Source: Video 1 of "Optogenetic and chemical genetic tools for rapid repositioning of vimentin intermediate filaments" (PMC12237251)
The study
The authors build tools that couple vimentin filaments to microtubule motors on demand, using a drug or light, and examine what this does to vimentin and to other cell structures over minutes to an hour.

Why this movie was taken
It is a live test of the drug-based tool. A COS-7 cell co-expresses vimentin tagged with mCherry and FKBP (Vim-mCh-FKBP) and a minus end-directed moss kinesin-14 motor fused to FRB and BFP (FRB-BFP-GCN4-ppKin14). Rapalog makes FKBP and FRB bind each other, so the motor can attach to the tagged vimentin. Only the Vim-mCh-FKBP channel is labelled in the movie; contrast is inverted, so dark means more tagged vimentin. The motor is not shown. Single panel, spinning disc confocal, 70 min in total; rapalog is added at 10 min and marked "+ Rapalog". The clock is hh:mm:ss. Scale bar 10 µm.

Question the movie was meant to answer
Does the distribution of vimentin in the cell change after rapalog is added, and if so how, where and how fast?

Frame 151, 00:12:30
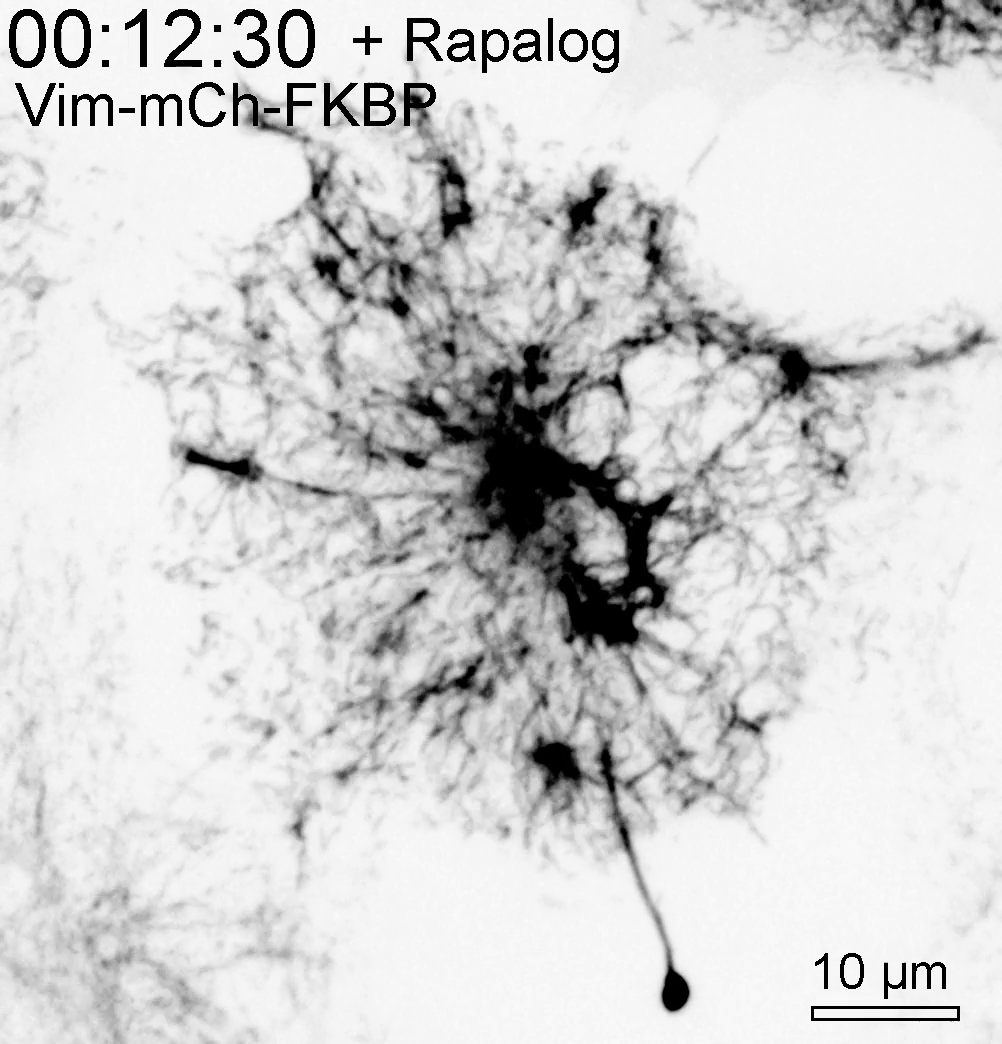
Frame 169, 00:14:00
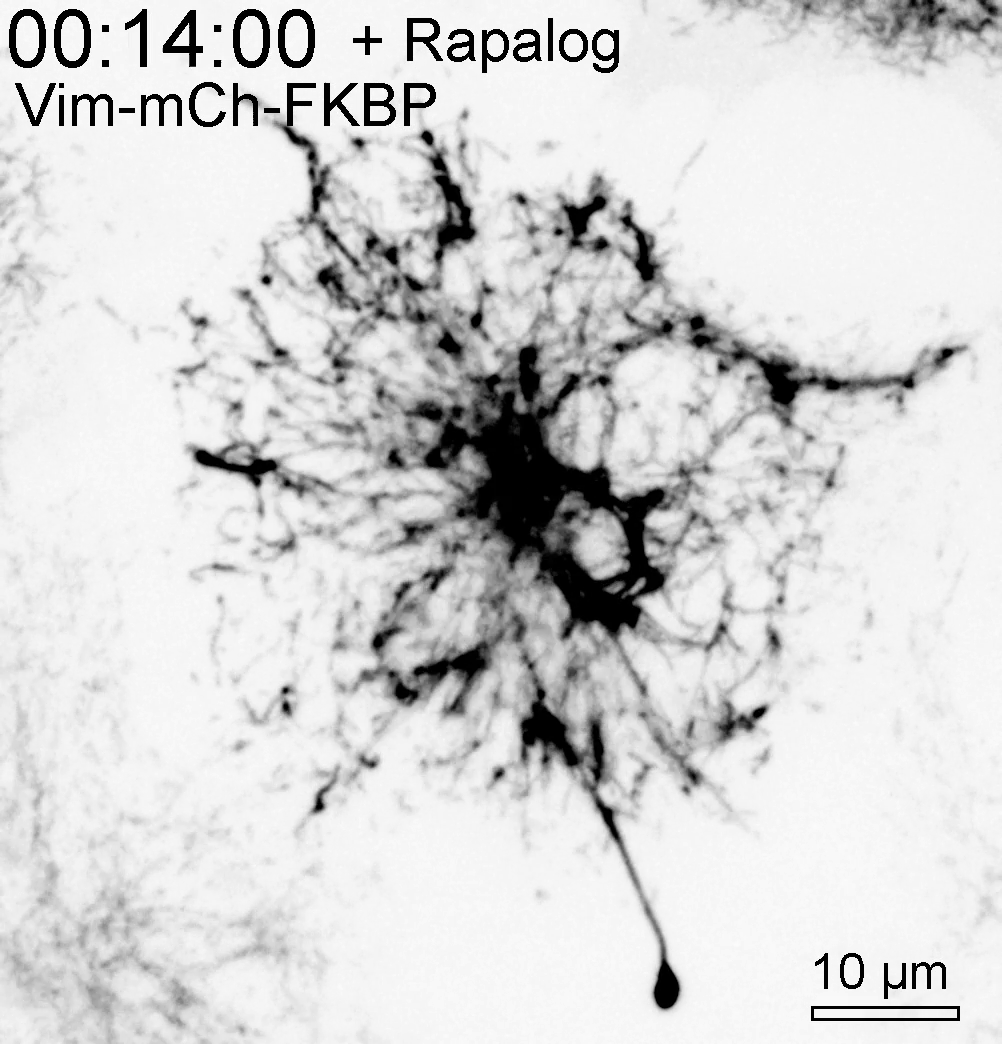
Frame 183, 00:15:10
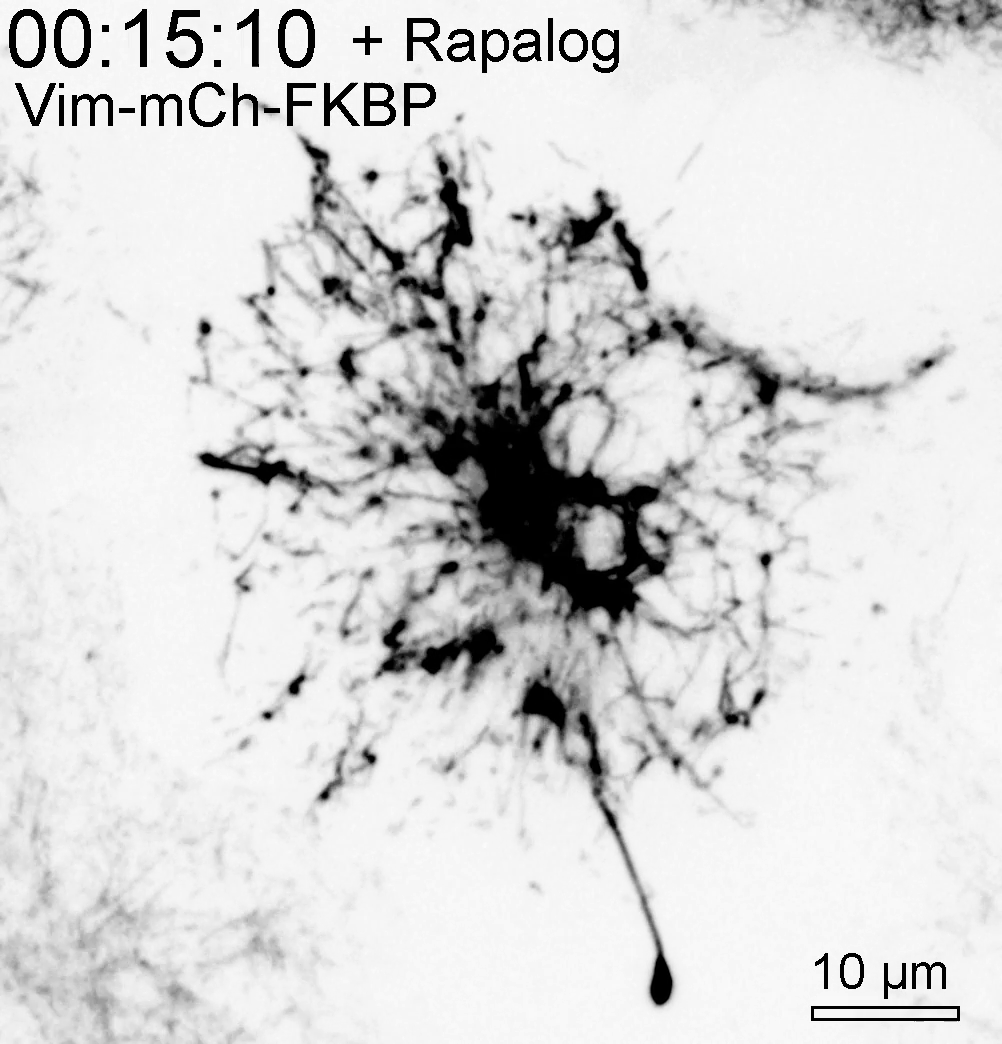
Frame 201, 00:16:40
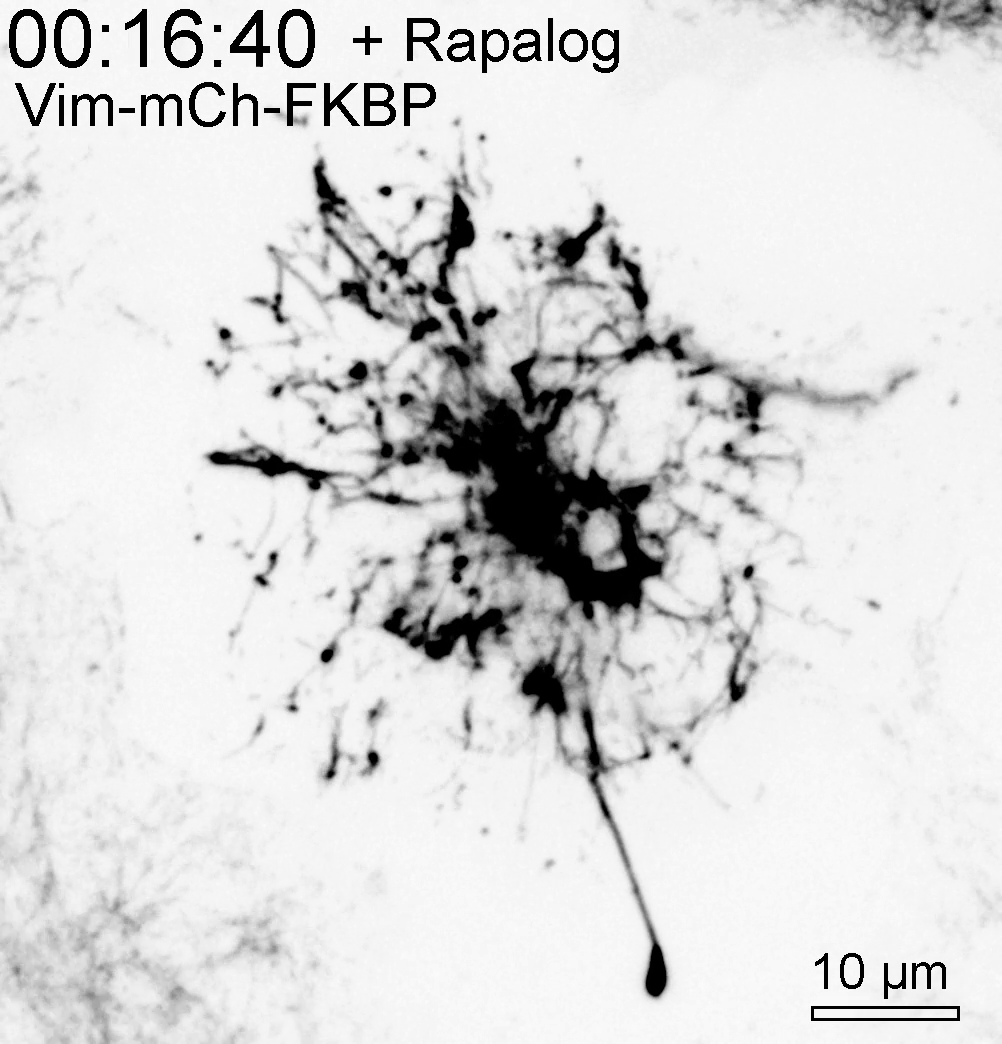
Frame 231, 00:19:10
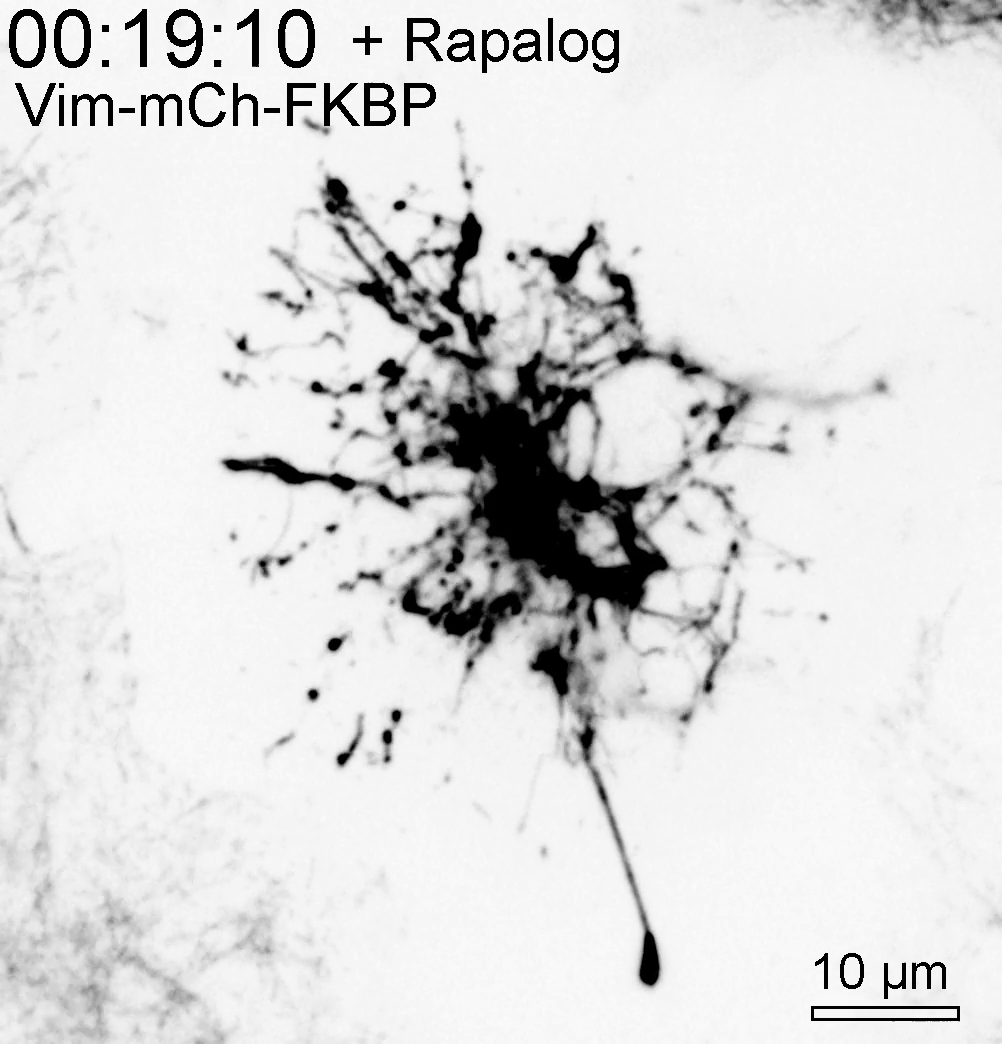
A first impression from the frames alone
Strands compact first at their outer, trailing ends, making tadpole-like pieces. Seen: as the mesh breaks up from about 14 min, many peripheral strands carry their densest knot at the outermost end, with a thinner strand running toward the hub. Established: vimentin filaments are non-polar and minus ends mostly lie centrally. If motors only pulled from the inner end, the outer end should trail as a thin straight tail. Inference: motors along the strand may drive the free outer end inward faster than the held inner part can move, so the filament piles up from behind. Compaction from the rear would explain knots without cutting and fits the later kinking of the left rod.

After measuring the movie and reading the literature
Vimentin knots: no proven preference for outer ends
When motors pull vimentin inward, some strands in this one cell look like tadpoles with the head facing outward, but the counts (24 outer-, 33 middle- and 17 inner-headed tracks of 74) do not establish that strands generally compact from behind.

What would decide the mechanism is missing: motor images, a photobleached stripe and a second cell with the same motor. This is one cell, and the claim rests on where knots sit.

After rapalog couples vimentin to a minus end-directed motor, the mesh draws inward and breaks into knots and strands. The first reader saw tadpoles headed outward and proposed compaction from behind.

The tadpoles exist, at left and lower left, for minutes. They are not shown to be the rule. Of 74 tracked radial pieces, 24 were densest in the outer third, 33 in the middle and 17 in the inner third (p = 0.35); other thresholds gave 13 against 10 of 52 and 29 against 16 of 87 (p = 0.68, 0.07). Including strands still attached to the hub, outward and inward tips were knobbed about equally: none of 12 comparisons reached p < 0.05.

Some results lean the other way. A first tracking run found 13 outer against 4 inner heads of 28 in frames 201-241 (p = 0.049). The left side has more mass outward (p = 0.045 and 0.014 at two thresholds), and per-frame counts favour outer ends 59 to 24, though they recount pieces. Given several thresholds and windows, a weak, late, left-sided bias remains possible.

The mechanism is less supported. The mesh converges, with outer regions faster, but end speeds within pieces disagree between thresholds: outer faster in 33 of 52 (p = 0.09), 34 of 74 (p = 0.92) and 44 of 87 (p = 0.28). Of four tadpoles chosen by eye and traced back, three begin at junctions: B at a V, C at a crossing, A at a corner where filaments already meet before the drug. D, with a growing head and inner tail, fits rear pile-up, and so does B's later shrinking inner tail. Heads are clipped, so mass gain cannot be measured.

My best reading, coalescence of cross-overs and loops in a converging mesh, is an inference; I did not measure fusion or rupture. The plus-end movies are not repeats: v2 shows no end bias, v3 an outward one. The minus-end light movies were not quantified.

The paper shows the clusters and motor along whole filaments, and in the passages read does not analyse strand ends. Its other figures were not opened. The mechanism has precedents in retracting mitochondria and actomyosin gels that densify first at their edge.

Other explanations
1. Pile-up from the trailing end as the general rule, about 12%. For: 1 of 4 traced tadpoles (D) fits, B's late phase fits; regional inward speed rises outward (2.1, 2.8, 3.4, 3.1 px per 20 s, frames 183-201), though that is motion of the whole mesh. Per-piece end speeds are inconsistent: threshold 25, outer 0.111 vs inner 0.090 px/s, outer faster in 33 of 52 (p = 0.09, for); threshold 45, 0.127 vs 0.133, 34 of 74 (p = 0.92); threshold 70, 44 of 87 (p = 0.28), left side 0.081 vs 0.119 (p = 0.02, against). Against: tips, junction origins.
2. Pre-existing clumps or anchored corners read as outer heads, about 20%. For: piece A and the left rod, both dense at the outer end by frame 121. Against: heads of B, C and D are new.
3. Display clipping or focus making apparent heads, about 8%. For: clipping is real. Against: knots move and persist for minutes. Focus was not tested.

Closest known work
PMC6013701 (opened, passages), nearest: rod-like mitochondria shorten on retrograde runs because the rear tip moves about 30% faster than the leading tip. Same direction and proposed mechanism; cargo and motors differ. 
PMC6018151 (opened, passages): contracting actomyosin gels start at the boundary and densify first at the periphery; in vitro. 
PMC3545444 (opened, passages): myosin fragments and compacts actin into foci. 
PMC12237251 (source, opened): clusters, no end analysis in passages read. 
PMC6590062 (not opened, abstract start only): vimentin 'knots' in early adhesion. 
Left as new: only whether rear-first compaction happens in vimentin strands, which these data do not show.

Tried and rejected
Blob-peak tail scoring found only 3-18 knots per frame; inward-only tails often outnumbered outward-only (e.g. 5 vs 3, 3 vs 0, 5 vs 1), for the first reader, but too few and background-prone. Per-frame piece counts favour outer ends after frame 183 (59 vs 24; my first report misprinted 28) but recount the same pieces. First tracker run was cut by the print limit, so its KIF5A part is unseen; its 201-241 result favours outer ends. A check gave no output, so its tangential null was never obtained. KIF5A as a polarity reversal is weak, since that motor also gives central clusters. Before rapalog radial speed was near zero (-0.19 to +0.05 px per 20 s), so drift does not explain the inflow.

